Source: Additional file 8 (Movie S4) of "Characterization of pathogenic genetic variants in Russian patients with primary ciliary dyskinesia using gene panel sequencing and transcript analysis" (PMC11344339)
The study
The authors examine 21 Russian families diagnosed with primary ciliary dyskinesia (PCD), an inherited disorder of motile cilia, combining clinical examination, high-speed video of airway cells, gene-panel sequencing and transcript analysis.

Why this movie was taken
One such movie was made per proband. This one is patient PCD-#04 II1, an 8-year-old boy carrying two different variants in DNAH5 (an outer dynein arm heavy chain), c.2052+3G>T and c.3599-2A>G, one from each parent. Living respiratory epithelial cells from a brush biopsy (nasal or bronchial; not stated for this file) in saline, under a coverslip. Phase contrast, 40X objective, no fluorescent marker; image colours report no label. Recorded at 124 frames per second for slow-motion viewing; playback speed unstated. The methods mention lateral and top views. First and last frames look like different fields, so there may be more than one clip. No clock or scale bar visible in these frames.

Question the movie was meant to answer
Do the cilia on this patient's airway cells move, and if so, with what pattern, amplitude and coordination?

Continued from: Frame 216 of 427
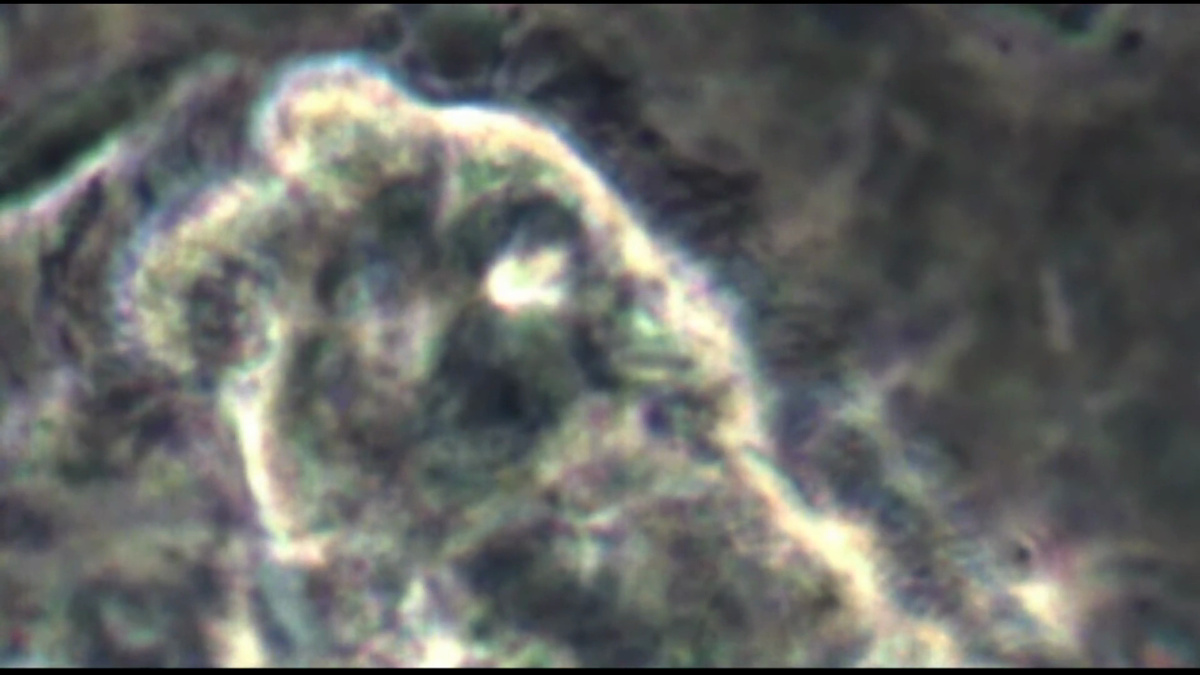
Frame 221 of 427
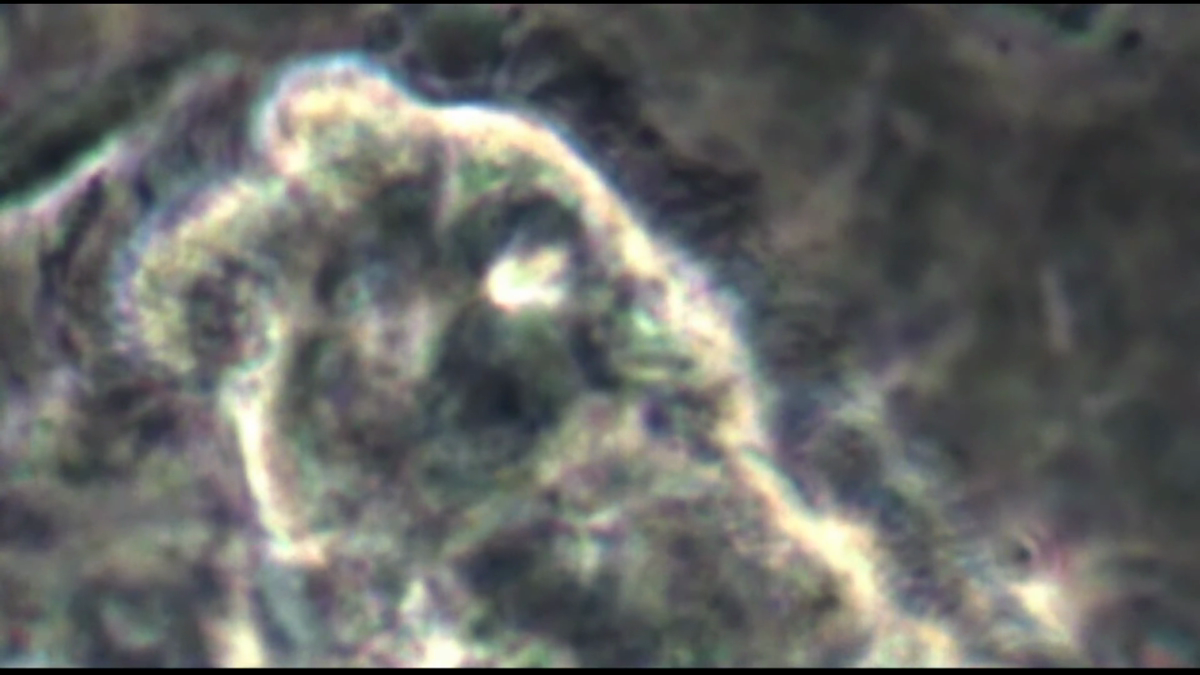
The cilia on this second cluster remain still over these few frames. Along the flank, the dark tufts keep their lean and tip line, and around the side lobe the fine radial striations keep their spacing and angle; what varies there is no more than flicker between neighbouring frames. If those striations are short lengths of cilia, as they probably are, a bend passing through them should have tilted or blurred them.

If movie frames match camera frames, about 160 ms has passed since the cut, or roughly one and a half to two and a half healthy beats at 10 to 15 Hz. A normal rhythm on these cells is therefore increasingly hard to support, consistent with axonemes short of outer-arm force. The few active cilia at the first strip's bend took about 0.4 s per cycle, so this sample cannot yet say whether similarly slow beating occurs here.

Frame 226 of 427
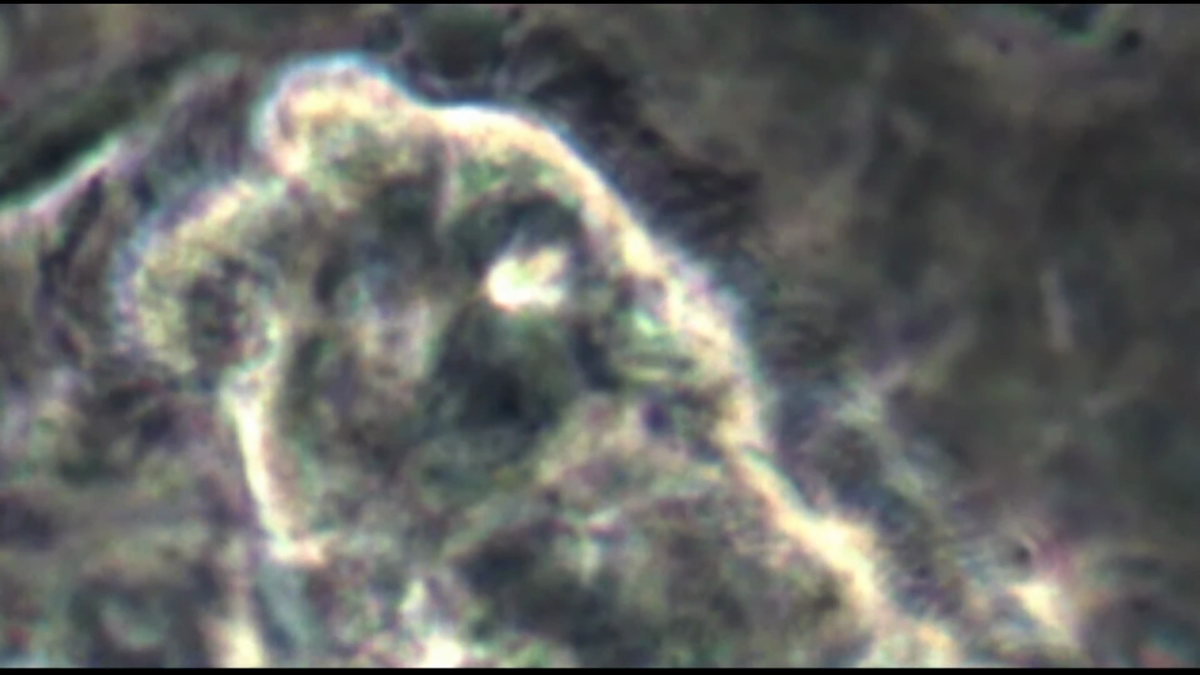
The cilia on this second cluster still make no stroke or passing wave. The flank tufts keep their overall lean and tip line, and most of the striations around the side lobe keep their spacing and angle. Compared with the first frames after the cut, a strand at the lobe's outer edge has shifted very slightly and the faint strand in the lower flank tuft has stayed indistinct, so a little slow movement may be present. If movie frames match camera frames, about 200 ms has passed since the cut, or two to three healthy beats at 10 to 15 Hz, so every normal cilium in focus should have gone through repeated strokes.

The side lobe also keeps its size and outline, so it is not visibly swelling or shedding over this interval, though that is too brief to judge the cell's health. The near-stillness still fits axonemes with too little outer-arm force, but it cannot separate that from cells stunned by brushing or cooling. A cycle as slow as that at the first strip's bend would be only half complete by now.

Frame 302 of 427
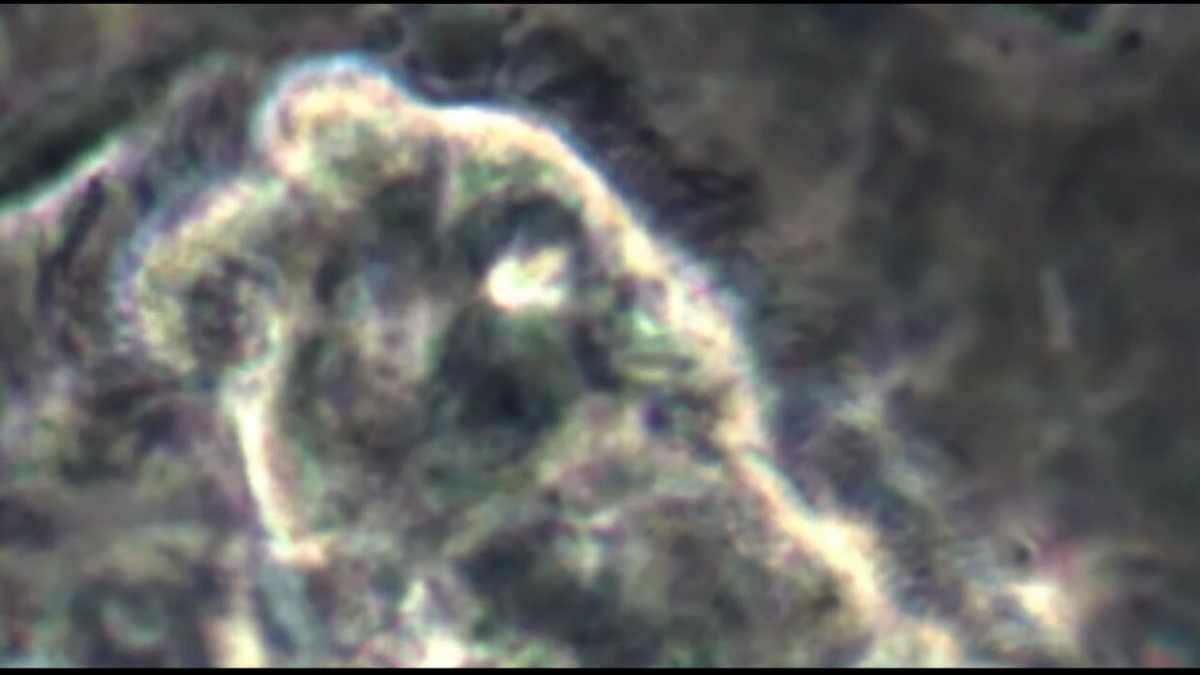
A few cilia on this second cluster now move, slowly and separately, while most of their neighbours stay still. Between about frames 264 and 290 a curved dark strand lifts away from the upper flank tuft, opening a small loop before it fades. The dark material in the cleft beside the side lobe becomes denser, and by the end of the stretch a strand at the lobe's outer edge is starting to lean outward. The lobe's short striations and most of the flank keep their lean and spacing, and no wave links the moving strands.

If movie frames match camera frames, about 0.8 s has passed since the cut, or 8 to 12 healthy beats at 10 to 15 Hz, yet each strand here makes at most one slow movement. That is slower and sparser than at the first strip's bend, where cilia cycled two to three times per second. If these strands are cilia, as their shape suggests, both groups show the same mixture of mostly still and a few feebly bending cilia, as axonemes lacking outer-arm force could produce. The cluster's outline stays stable, with no sign of acute cell breakdown, but cilia stunned by brushing or cooling are not excluded.

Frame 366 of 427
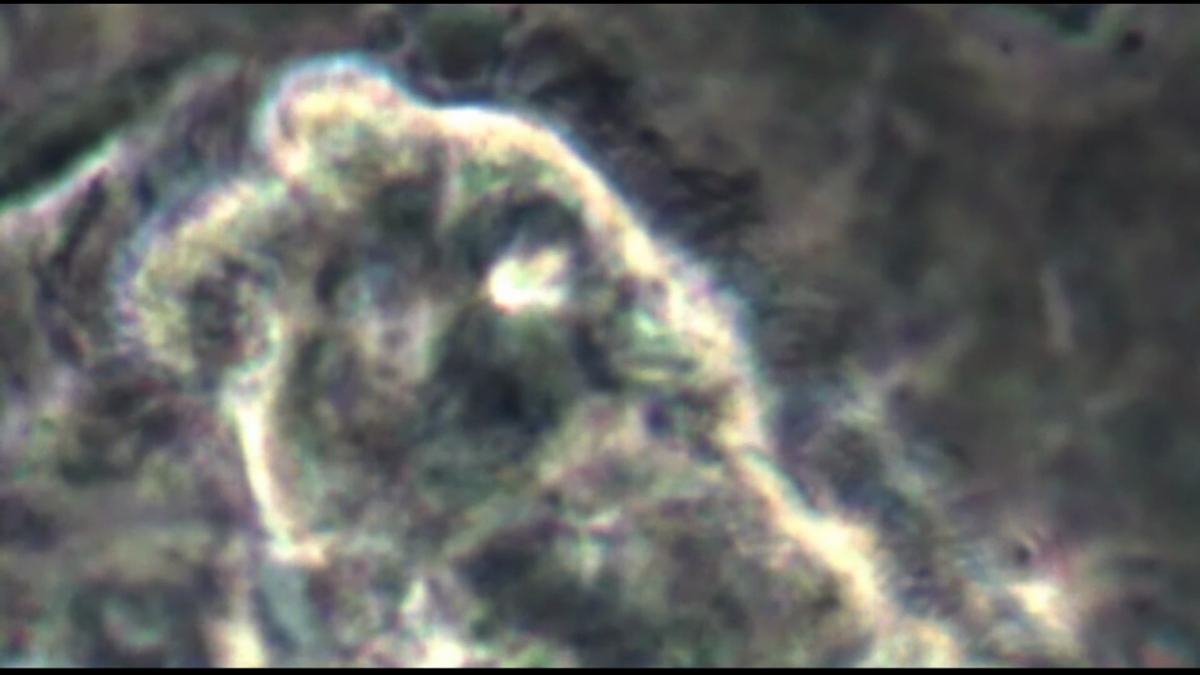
A cilium, or a small bundle of them, at the outer edge of the side lobe bends outward and starts back. From about frame 290 it leans steadily into the saline, reaches its furthest point near frames 345 to 350, and by now is swinging back toward the lobe. In the cleft between the lobe and the neighbouring cell edge, the dark strands have also rearranged: a fairly upright band looks more broken, with a slanting strand at its lower end. Most of the flank and the lobe's short striations keep their posture.

The lean outward takes about 0.45 s if movie frames match camera frames, far longer than a whole healthy beat of 0.07 to 0.1 s. An excursion by one strand, with its base in place and its neighbours nearly still, is probably a feeble active bend, perhaps from residual inner-arm force, because flow should push neighbouring cilia together. A single swing cannot exclude passive flexing, and in the cleft drifting mucus could look the same. About 1.3 s has passed since the cut, or 13 to 20 healthy beats, so both fields now fit severely impaired bending.

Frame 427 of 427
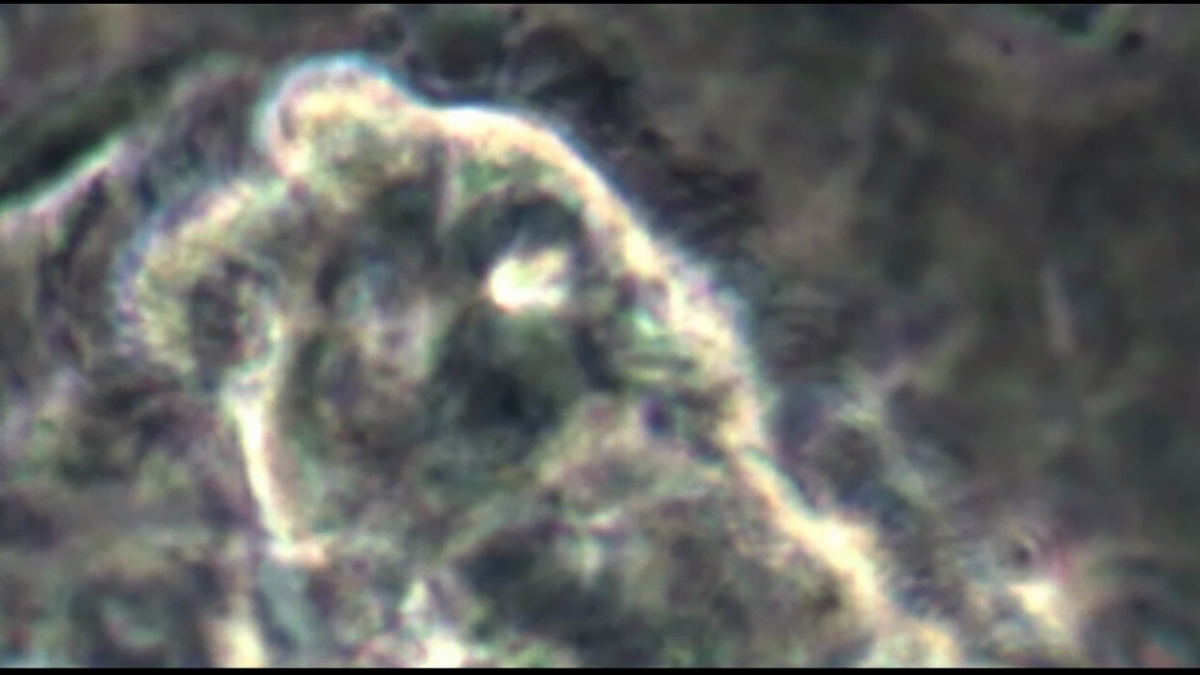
The cilium at the side lobe's outer edge finishes its return by about frame 380 and then rests, completing one out-and-back bend in roughly 90 frames, about 0.7 s if movie frames match camera frames. Near frames 400 to 420 a dark strand comes back into place above the upper flank tuft, where one had lifted away earlier. The rest of the flank keeps its lean and reach, most of the lobe's striations keep their angle, and the cleft strands shift only slightly.

About 1.8 s has passed since the cut, or 18 to 27 healthy beats at 10 to 15 Hz, and I find no strand here that repeats its movement rhythmically. Across both fields, the cells have built cilia, but most are still or nearly so, and the few that move do so slowly and out of step, without a coordinated wave or visible transport. This is what too little DNAH5, and so too little outer-arm force, would probably produce; loss of DNAH5 is known to leave cilia mostly immotile or flickering (PMC11003934). The movie alone cannot identify the missing motor or exclude an effect of brushing or cooling; the boy's two DNAH5 variants supply that link.

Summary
Airway cilia bend when dynein arms slide neighbouring microtubule doublets, with outer arms supplying most of the force. If movie frames match camera frames, two groups of this boy's cells were each sampled for under 2 seconds.

In the first (frames 1–200, about 1.6 s), a side-on strip kept a continuous ciliary fringe, most of which made no stroke. A few cilia at the bend of the border did beat: their tips swung outward slowly and returned faster four times, near frames 40, 94, 137 and 181, or about 2.3 to 2.9 times per second. Their reach was similar to the local depth of the fringe. Single tips elsewhere flicked briefly at irregular times.

After the cut, a rounded cluster (frames 201–427, about 1.8 s) was stiller. One cilium or bundle at the side lobe's edge made a single out-and-back bend over about 0.7 s (frames 290–380), a strand on the flank lifted away near frames 264–290, and the cleft strands rearranged. Neither group showed a coordinated wave or visible transport. Too little outer-arm force is a probable cause.

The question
The movie answers much of this. Most cilia are still or nearly so, and a minority move slowly, irregularly and out of step with their neighbours. The cell bodies stay fixed while the tips move, so this is ciliary movement rather than drift. The rates depend on movie frames matching camera frames; on the same assumption another patient's recording in this series beats at about 12 to 13 Hz, a sensible rate. The supplied kymograph misses the movement because its line lies in saline in the first field and crosses mainly the cell border in the second; lines through the ciliary tips show it. The movie cannot exclude cooling or brushing injury, or prove that DNAH5 is the cause.

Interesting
1. Residual beating is confined to a few cilia, clearest at the first strip's bend. I am fairly confident it is active there, because it repeats with unequal outward and return phases. Inner arms, or some normal DNAH5 from leaky splicing, could drive it. Other DNAH5 patients also show sparse slow or disorganised beating (PMC13598022, PMC11003934). Longer recordings at 37 °C, ATP depletion and DNAH5 staining of the same cells would test whether the moving cilia are those that keep some outer arms.

2. The second cluster's cilia form uneven, bunched tufts, unlike the first strip's fairly even fringe. Uncleared mucus, poor alignment or brushing could cause this. I am fairly sure of the difference, but not its cause, and viewing angle may contribute. Washing the cells, mapping basal-foot orientation by electron microscopy, and regrowing cells at an air–liquid interface would help, since a defect persisting in culture would point away from brushing.

3. Bright round inclusions in the first strip and rounded lobes in the second could reflect secretory cells or stress. Confidence is low. MUC5AC staining and a viability dye, with healthy brushings handled identically, would separate these and test whether injury stunned the cilia.

